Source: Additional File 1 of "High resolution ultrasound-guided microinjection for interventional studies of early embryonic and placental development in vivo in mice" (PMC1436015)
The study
The authors develop a way to inject small volumes into chosen regions of the early mouse conceptus (embryonic day 6.5 to 7.5) in anaesthetised pregnant CD-1 mice, using high-frequency ultrasound to guide the pipette.

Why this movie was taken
It is part of the basic description of what ultrasound imaging shows before any injection. A conceptus at E6.5 is seen in longitudinal view inside the exteriorised uterus, which in this method lies in room-temperature saline. No injection is described for this clip. Single greyscale panel, no fluorescent marker: bright means strong echo, dark means weak echo. 40 MHz probe, spatial resolution about 50 µm, 34 frames/s. The printed acquisition clock runs from 11:09:26 to 11:09:30 (about 4 s). The depth scale on the right is in mm; smallest divisions are 100 µm. The frames carry no anatomical labels.

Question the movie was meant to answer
Which parts of the conceptus, if any, can be made out by real-time ultrasound at this age, and how clearly?

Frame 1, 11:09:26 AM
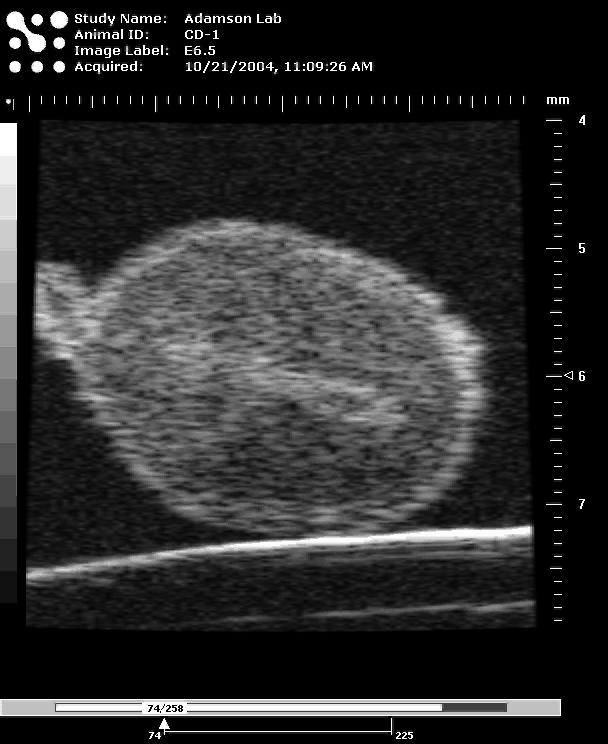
The system is a single implantation site: a mouse conceptus at the onset of gastrulation, embedded in the uterus that nourishes it. From other work, an E6.5 embryo is an egg cylinder a few tenths of a millimetre long, with epiblast and extraembryonic ectoderm wrapped in visceral endoderm and capped by the ectoplacental cone. It has no heartbeat or circulation yet, so it depends on exchange with the surrounding decidua, the transformed uterine stroma. The clip asks how much of this ultrasound can resolve before any injection.

Here the uterus forms an intact swelling about 3.2 by 2.4 mm, filled by speckled tissue, most likely decidua, with no clear fluid cavity. Its echogenic rim is probably the serosal surface meeting saline plus thin myometrium; in intact mice at about this age the myometrium itself echoed less than decidua (PMC4037759). An oblique echogenic band, brightest over roughly 1.2 mm, probably marks the conceptus and its chamber. It is too long to be the egg cylinder alone, so it may include ectoplacental cone or remnant uterine lumen, which was still visible at about this age in that study. At the end farther from the tissue stub the band splits into two strands about 0.2 mm apart, possibly the borders of chamber or conceptus. The stub could be mesometrium, which would fit the band's axis, or adjoining uterine horn. One frame cannot reveal contraction or maternal blood flow.

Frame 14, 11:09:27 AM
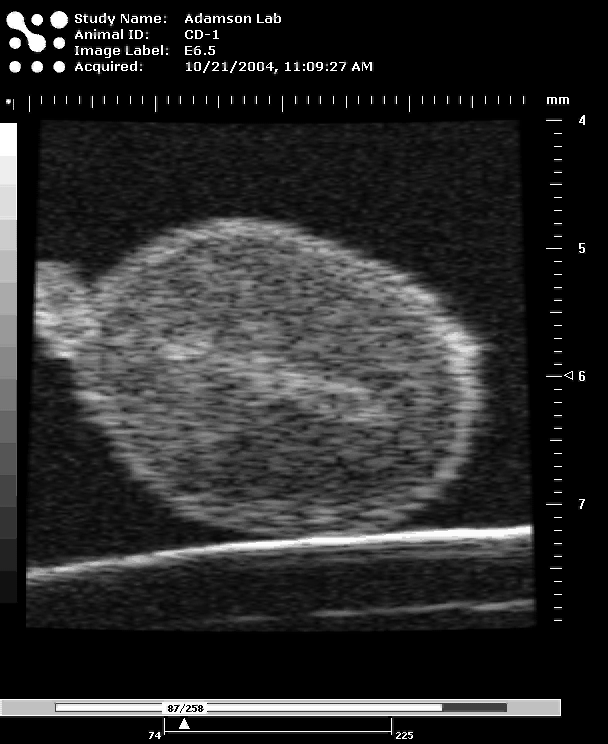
The conceptus and its decidua show no clear physiological change here, which fits the roughly 0.4 s that passed (13 frames at 34 per second). Gastrulation movements take hours, and an E6.5 embryo has no heartbeat to reveal itself.

The decidual speckle rearranges, and the central echogenic band looks more continuous while its end farther from the stub draws in by about 0.1 mm. No growth or cell movement is that fast. More likely the ultrasound slice now cuts the tissue at a slightly different level, through probe movement or maternal breathing; this clip cannot separate the two. The uterine wall keeps nearly the same outline, with no travelling indentation or overall narrowing, so there is no sign of a myometrial contraction.

Because the band persists while the speckle changes, it is probably a real structure. A separate echogenic patch lies between it and the stub, possibly remnant lumen or ectoplacental tissue, but no boundary identifies either.

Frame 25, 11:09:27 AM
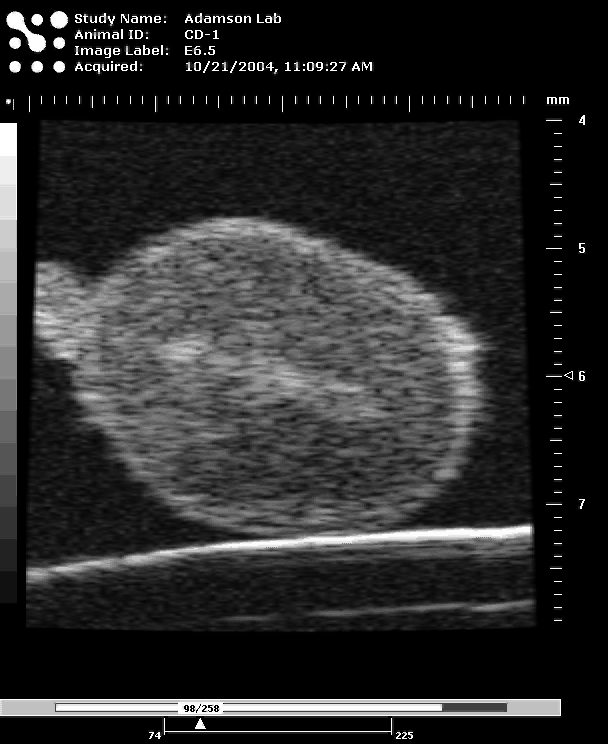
The conceptus and uterus again show no clear physiological change over about 0.3 s (11 acquisition frames). The uterine wall keeps its outline, so there is still no sign of a myometrial contraction.

The presumed conceptus and its chamber stay in place, but their echo weakens gradually at the end farther from the stub, while the separate patch nearer the stub becomes somewhat more distinct. Tissue cannot remodel this fast. The steady drift without displacement suggests that the imaging plane is sliding slightly across a thin, tilted structure, cutting less of one end and more of the other. If so, the patch and band could be parts of one axis, such as lumen remnant, ectoplacental cone and embryo, but this is a guess.

Decidua on the deep side of the band stays less echogenic than decidua on the other side. That could reflect regional decidual structure, or simply sound lost in the overlying tissue. No embryonic cavity or tissue layer is distinguishable.

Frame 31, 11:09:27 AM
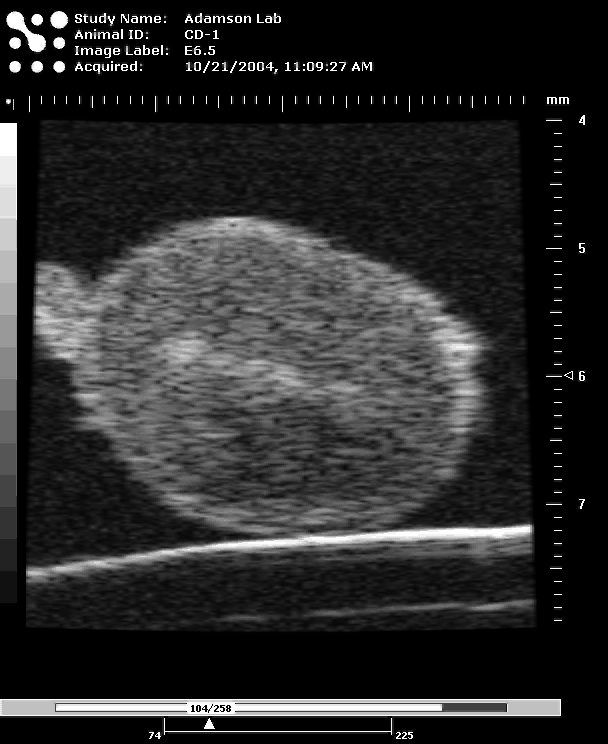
The conceptus and uterus show no clear physiological change over about 0.2 s (6 acquisition frames). The uterine wall holds its outline, again with no sign of a myometrial contraction.

Within the decidua, the presumed conceptus and chamber continue the same gradual drift. The end farther from the stub fades further into decidual speckle, while the patch nearer the stub becomes fuller and now almost joins the middle of the band. This modestly supports the earlier guess that patch and band belong to one axis, perhaps lumen remnant or ectoplacental tissue leading to the embryo, although their alignment alone cannot identify either. The one-way fading without displacement still fits a slice sliding across a tilted structure better than tissue movement.

The weaker-echo decidua beneath the band now reaches somewhat closer to the stub side. A shifting slice could explain that too, so it need not mean a change in the tissue or its blood content.

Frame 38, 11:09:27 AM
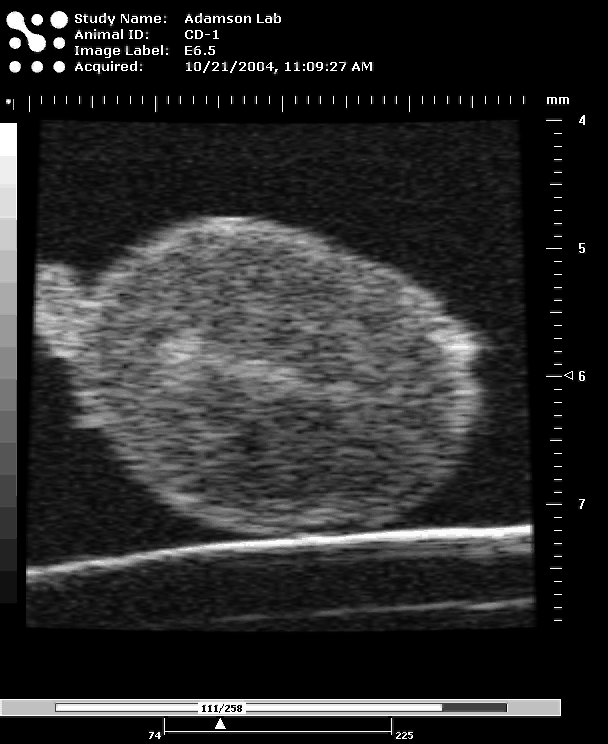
The conceptus and uterus again show no clear physiological change over about 0.2 s (7 acquisition frames), and the uterine wall keeps its overall outline.

Inside the decidua, the far half of the presumed conceptus and chamber now all but merges with the surrounding speckle, leaving only the near half of the band. The patch nearer the stub stays in place, enlarges slightly and is the strongest compact echo within the decidua. The link between the two has not strengthened, so it adds little to the idea of one continuous axis. The patch's persistence makes it probably a real structure, but at roughly 0.3 mm across it could be ectoplacental tissue, remnant lumen or part of the embryo; in another study at about this age a strongly echoing spot was assigned to the embryo (PMC4037759).

The stub now meets the uterine wall more broadly, with the notch beside it partly filled, and a small ledge on the wall just below the stub becomes plainer. Because these changes accompany the internal fading without displacement, a shifted slice remains the likeliest cause. Broader contact fits either mesometrium or adjoining horn.

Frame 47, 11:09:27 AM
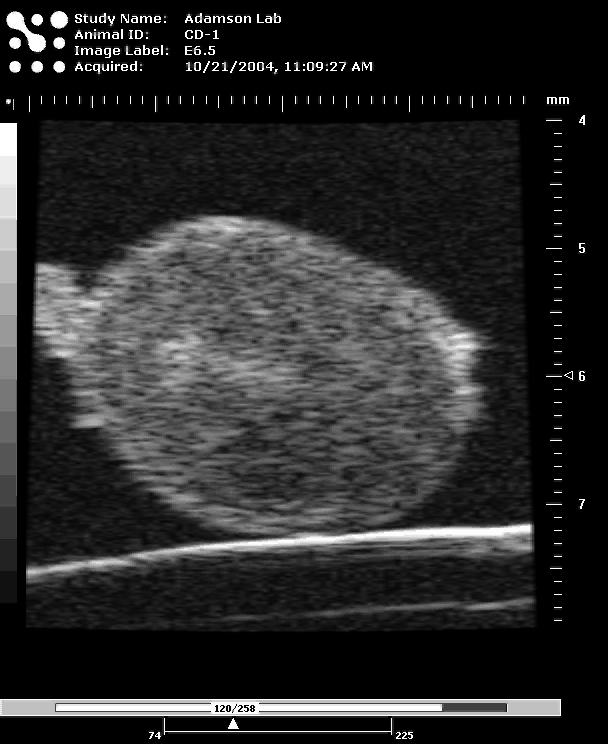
The conceptus and uterus show no clear physiological change over about 0.26 s (9 acquisition frames), and the wall again shows no travelling contraction.

Inside the decidua, the presumed conceptus and chamber become harder to tell from their surroundings. The far half of the band is now lost in speckle and its near half spreads into a broader streak. The patch nearer the stub breaks into several small echoes but remains the strongest echo within the decidua, so it is still probably real tissue, though blurred and unidentified. The uterine wall at the end away from the stub loses echo along its deeper part, shortening its strongly echoing stretch from about 0.9 to 0.8 mm and leaving a slightly scalloped edge. All this develops gradually while the overall outline stays put, so the slice is probably still sliding through the site. Slight local wall shortening could also scallop the edge, but nothing else supports it.

The weaker-echo decidua, which earlier reached toward the stub, now ends there at an oblique border. That reversal within a fraction of a second argues against a change in tissue or blood content.

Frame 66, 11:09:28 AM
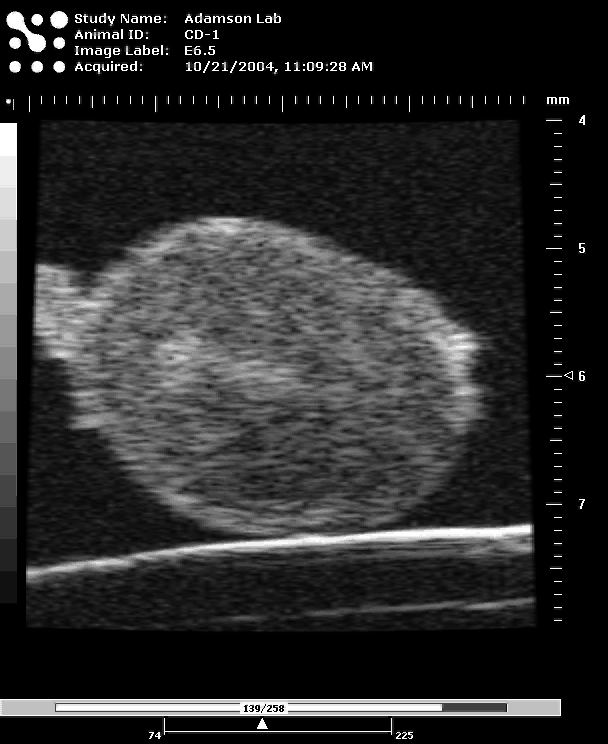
The conceptus and uterus show no clear physiological change over about 0.56 s (19 acquisition frames), and the uterine wall keeps its outline with no contraction. Instead the one-way drift reaches its limit and turns back. The presumed conceptus and chamber continue to fade for about 0.3 s, until only the patch nearer the stub and a short piece of band stand out. The decidual speckle is then nearly fixed for several tenths of a second, and in the last 0.1 s it rearranges into a pattern close to the one seen about 0.7 s earlier, as the near half of the band regains echo.

Tissue does not rebuild the same fine speckle after changing it, so the ultrasound slice has very probably returned along its own path through unchanged decidua. The bright reflector beneath the uterus, probably its support, also shifts slightly toward the probe before this turn and starts back after it. That suggests that probe and whole preparation moved relative to each other, rather than the uterus moving alone. No embryonic cavity or tissue layer emerges during the still period, but this plane barely cuts the axis, so it is a poor test of what ultrasound can resolve.

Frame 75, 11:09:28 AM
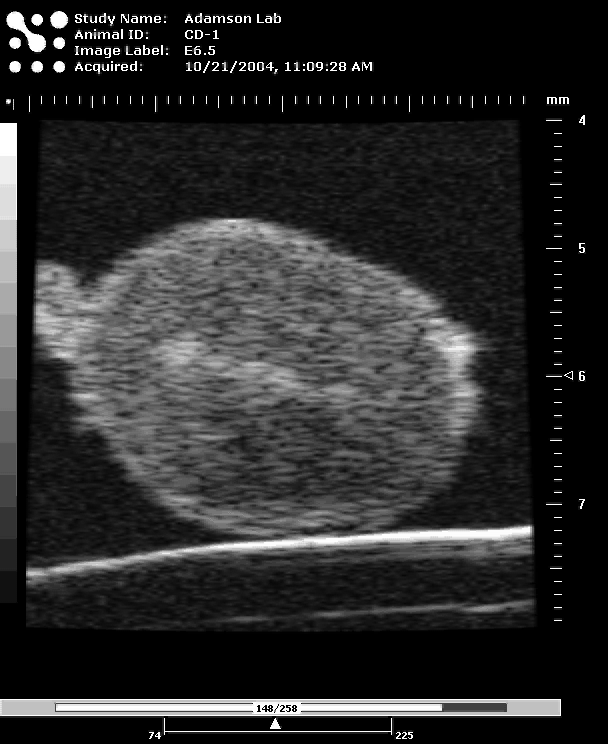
The conceptus and uterus show no clear physiological change over about 0.26 s (9 acquisition frames), and the wall keeps its outline without contracting. Instead, the earlier fading partly reverses. The presumed conceptus and chamber sharpen into a narrower oblique band, slowly at first and most clearly in the last few acquisition frames, while the notch beside the stub deepens again. The fine decidual speckle now resembles that of about 1.2 s earlier, so the slice is very probably moving back through the same tissue toward the band's axis. Recovery at the same site shows that the structure was never lost. A breath could have nudged the slice, but one return does not establish a rhythm.

The compact patch nearer the stub now lines up with the band and nearly joins it, together spanning about 1.4 mm. This strengthens the one-axis idea, though which part is embryo, ectoplacental cone or lumen remains unknown. The weaker-echo decidua again borders the band's deep side. Slice position clearly governs how much of the conceptus region is visible, although still no cavity or tissue layer appears.

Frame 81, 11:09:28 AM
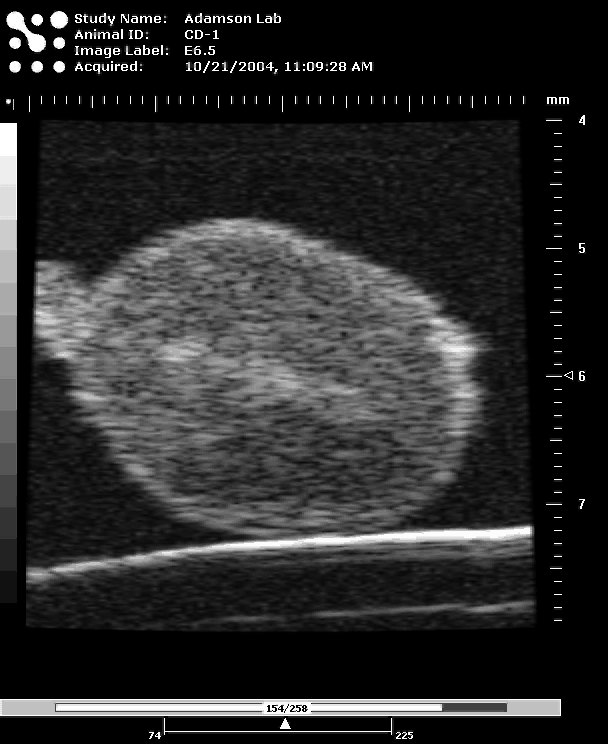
The conceptus and uterus show no clear physiological change over about 0.18 s (6 acquisition frames), and the uterine wall keeps its outline without contracting. The recovery seen last time continues. The presumed conceptus and chamber regain echo through the middle and toward the end farther from the stub, so the recognisable band lengthens by several tenths of a millimetre. The near half looks somewhat broader, and the patch nearer the stub flattens and shrinks slightly but stays in line with it.

The uterine wall follows the same reversal: the small ledge below the stub disappears, and the far wall regains echo along its deeper part. Speckle, band and wall together now resemble their appearance about 1.7 s earlier. A single slice moving back along its path explains this linkage better than separate changes in embryo, decidua and wall. The largest step falls in the last acquisition frame or two, so the motion is uneven, and the clip does not show what drives it. Patch and band keep their positions and alignment, so one axis remains plausible, though still unidentified.

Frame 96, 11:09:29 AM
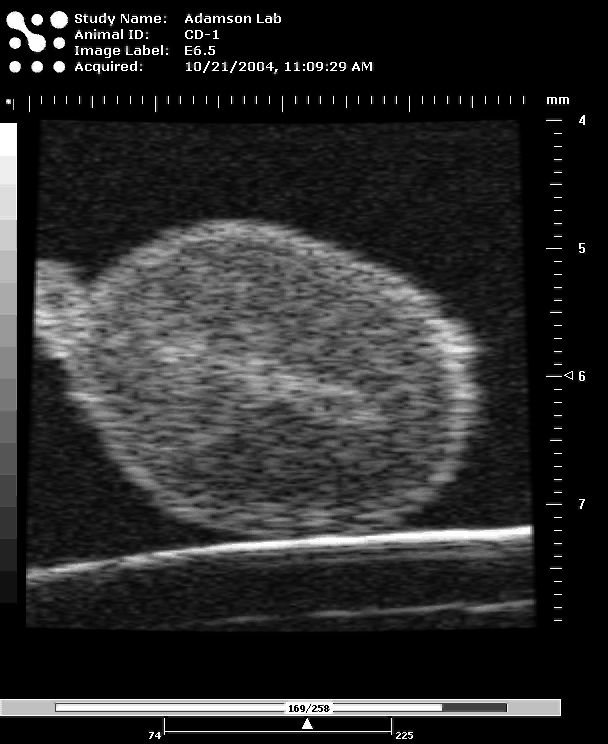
The conceptus and uterus show no clear physiological change over about 0.44 s (15 acquisition frames), and the uterine wall keeps its outline without contracting. The presumed conceptus and chamber continue to regain echo toward the end farther from the stub, again forming an oblique band about 1.2 mm long, while the patch nearer the stub dims and breaks up in place. A second, deeper strand begins to reappear at the far end. This is the reverse of the early drift, when the far end faded as the patch strengthened, and part of the early decidual speckle has returned too. The see-saw supports a slice moving back across a tilted structure, because tissue would not remodel and recover within seconds.

The weaker-echo decidua again borders the band's deep side closely, making that edge easier to see. The reflector beneath the uterus has also shifted back to about its starting depth, which points to relative motion of probe and whole preparation. The change is slow for breathing: isoflurane-anaesthetised mice typically take brief breaths of about 0.2 s, 30 to 60 per minute (PMC6154312). The band is recognisable as a whole, but embryo, ectoplacental cone and lumen remain inseparable within it.

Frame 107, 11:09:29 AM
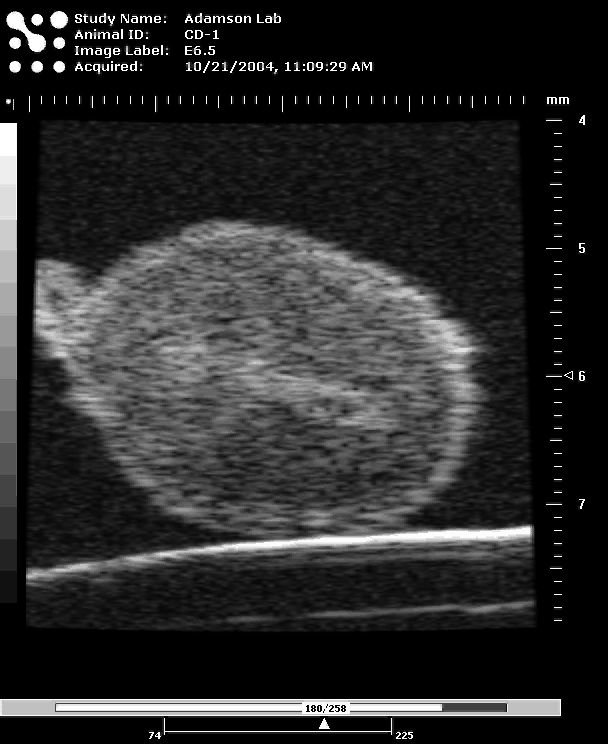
The conceptus and uterus show no clear physiological change over about 0.32 s (11 acquisition frames), and the uterine wall nearly keeps its outline, with no travelling indentation. The presumed conceptus and chamber gradually thin into a narrower oblique streak, while weaker-echo decidua comes to lie directly along more of its deep side. The band's middle loses a little echo, but its far end persists, so its edge is clearer even though its core is fainter. The patch nearer the stub stays in place and ends more diffuse.

This continues the see-saw in the last note, and a slice still drifting across a tilted, thin structure explains it better than tissue narrowing. Near its far end the streak splits into two strands about 0.2 mm apart with a weaker-echo core, several times the stated 50 µm resolution. The same pair, at the same spacing, was present when the clip began, although the surrounding speckle is now largely different. That makes chance speckle unlikely and a real structure probable. Opposing walls of the implantation chamber or two sides of the conceptus would fit, but no boundary tells which, and the core cannot be called a cavity or germ layer.

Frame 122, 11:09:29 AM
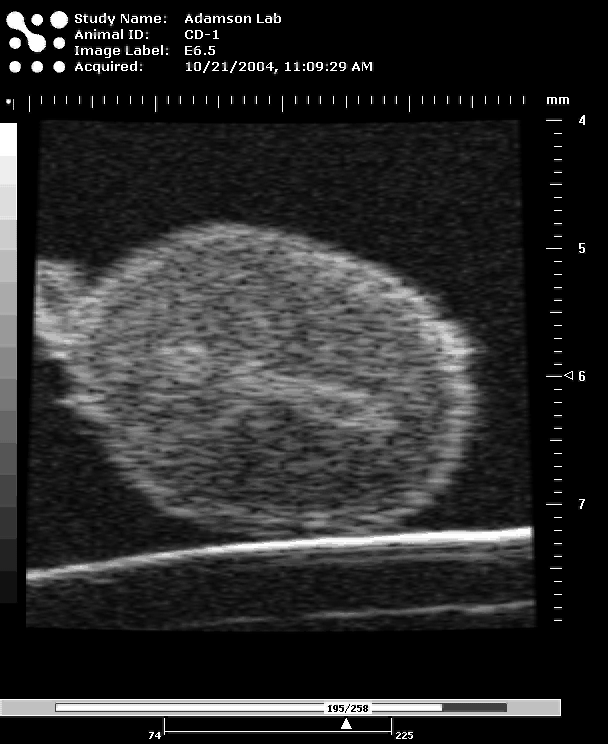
The conceptus and uterus show no clear physiological change over about 0.44 s (15 acquisition frames), and the uterine wall keeps its overall outline without a travelling contraction. The presumed conceptus and chamber hold their position. The patch nearer the stub and the near half of the band lose echo, and a gap of about 0.1 mm opens between them, while the far end keeps its echo. This is the opposite bias to the early part of the clip, when the patch dominated and the far end vanished, so the slice has probably moved farther along the same path.

Just below the stub, the wall develops a sharper small recess and spur while the rest stays put. A local myometrial twitch could do this, but a slightly shifted slice through irregular wall or attached tissue is likelier: the interior speckle changes too, and a similar ledge came and went earlier as the band faded and returned.

The two strands at the far end persist about 0.2 mm apart, still around a weaker-echo core. Chamber walls or conceptus borders remain guesses. A pale arc in the weaker-echo decidua beneath the streak is too indistinct to identify, and no fluid cavity or germ layer is resolved.

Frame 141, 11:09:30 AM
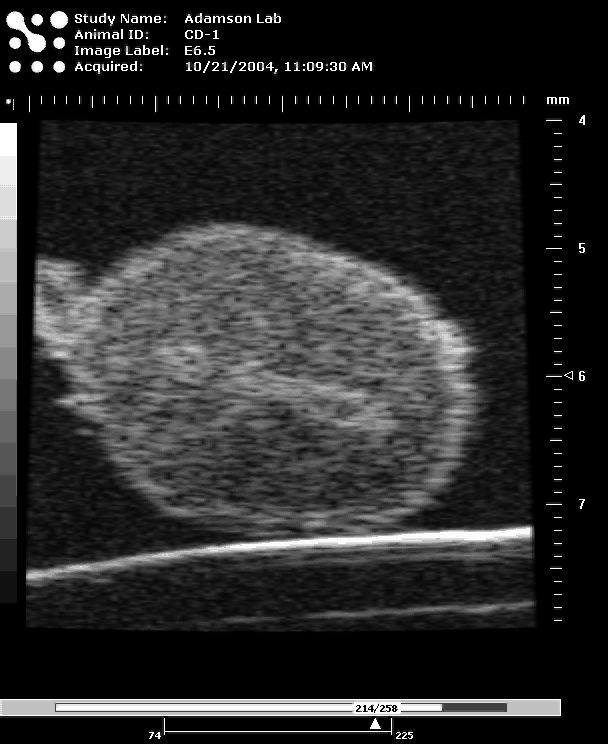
The conceptus and uterus show no clear physiological change over about 0.56 s (19 acquisition frames). The uterine wall keeps its outline without a travelling contraction, and the fine decidual speckle changes only slightly. It drifts for roughly 0.35 s and then returns close to where the interval began, so the slice has probably slowed, turned and started back. The reflector beneath the uterus turns at about the same moment. This second turn comes about 2.3 s after the first, a swing much slower than the brief breaths expected of an anaesthetised mouse, so motion between probe and preparation is the better guess.

The presumed conceptus and chamber stay in place as an oblique streak about 1.2 mm long, with weaker-echo decidua along the deep side. Its two far strands persist about 0.2 mm apart, but because this speckle is largely preserved the interval adds little new evidence about them. The patch nearer the stub remains separate and looks slightly more rounded.

The small recess and spur below the stub remain, with a faint extra echo beside them. Irregular wall or attached tissue still explains this best, although persistence alone does not exclude a held contraction. Near-stillness still reveals no fluid cavity or germ layer.

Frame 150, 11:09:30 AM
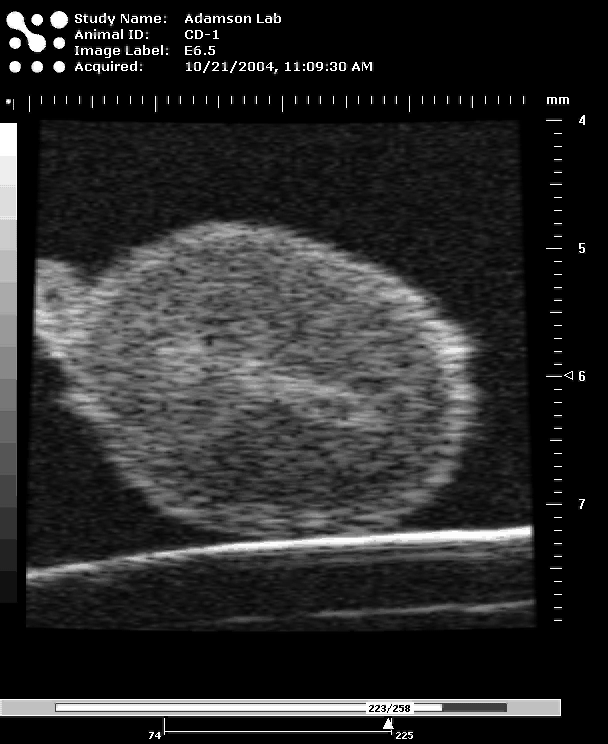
The conceptus and uterus show no clear physiological change over about 0.26 s (9 acquisition frames), but the near-stillness ends: decidual speckle rearranges progressively while the uterine wall keeps its overall outline.

The patch nearer the stub and the near half of the presumed conceptus and chamber regain echo, closing most of the gap between them, while the end farther from the stub weakens slightly and the visible streak shortens by roughly 0.1 mm. The speckle now matches that of about 1.2 s earlier, so the slice is very probably sliding back through the same tissue; remodelled tissue would not recover its old pattern. The repeated alignment modestly favours one axis, without identifying embryo, ectoplacental cone or lumen.

The two far strands are somewhat weaker but keep their spacing of about 0.2 mm, leaving chamber walls or conceptus borders as unproven candidates. The spur below the stub blunts and its extra echo disappears alongside these interior changes, which favours slice movement over a held myometrial contraction. The conceptus region remains locatable, but no fluid cavity or germ layer is resolved.

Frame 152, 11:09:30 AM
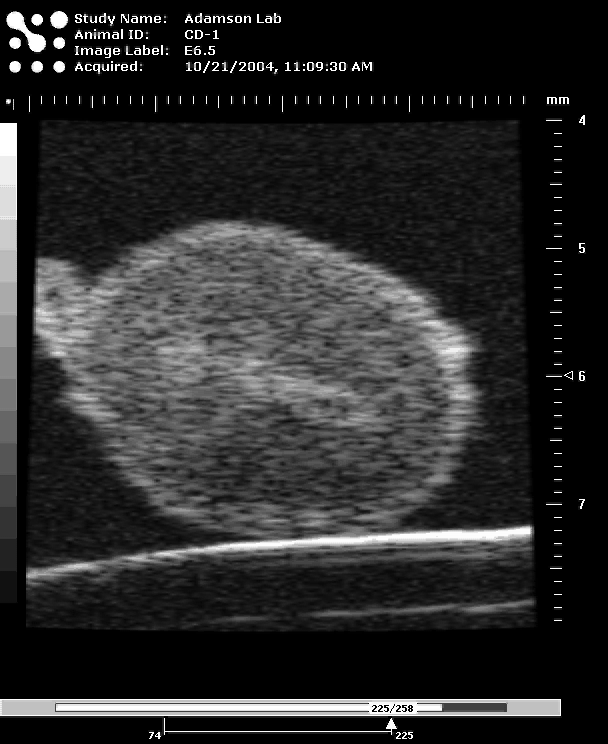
The conceptus and uterus show no physiological change over about 0.06 s (2 acquisition frames), far too short for embryonic growth or a smooth-muscle contraction to become visible. The uterine wall keeps its outline. The presumed conceptus and chamber stay in place, with the patch nearer the stub roughly in line but not clearly joined. Small speckle changes only suggest that the slice is still sliding slightly. Two faint strands remain at the streak's far end, about 0.2 mm apart. They are separable at this resolution, but nothing identifies them as chamber walls or conceptus borders.

This is the last frame of the marked loop. Over about 4 s, an oblique echogenic axis inside the decidua fades and returns at the same site as the slice swings across it, so the probable conceptus region can be located in real time. Embryo, ectoplacental cone and chamber cannot be told apart in this clip, and no fluid cavity, germ layer, uterine contraction or blood flow is demonstrated.

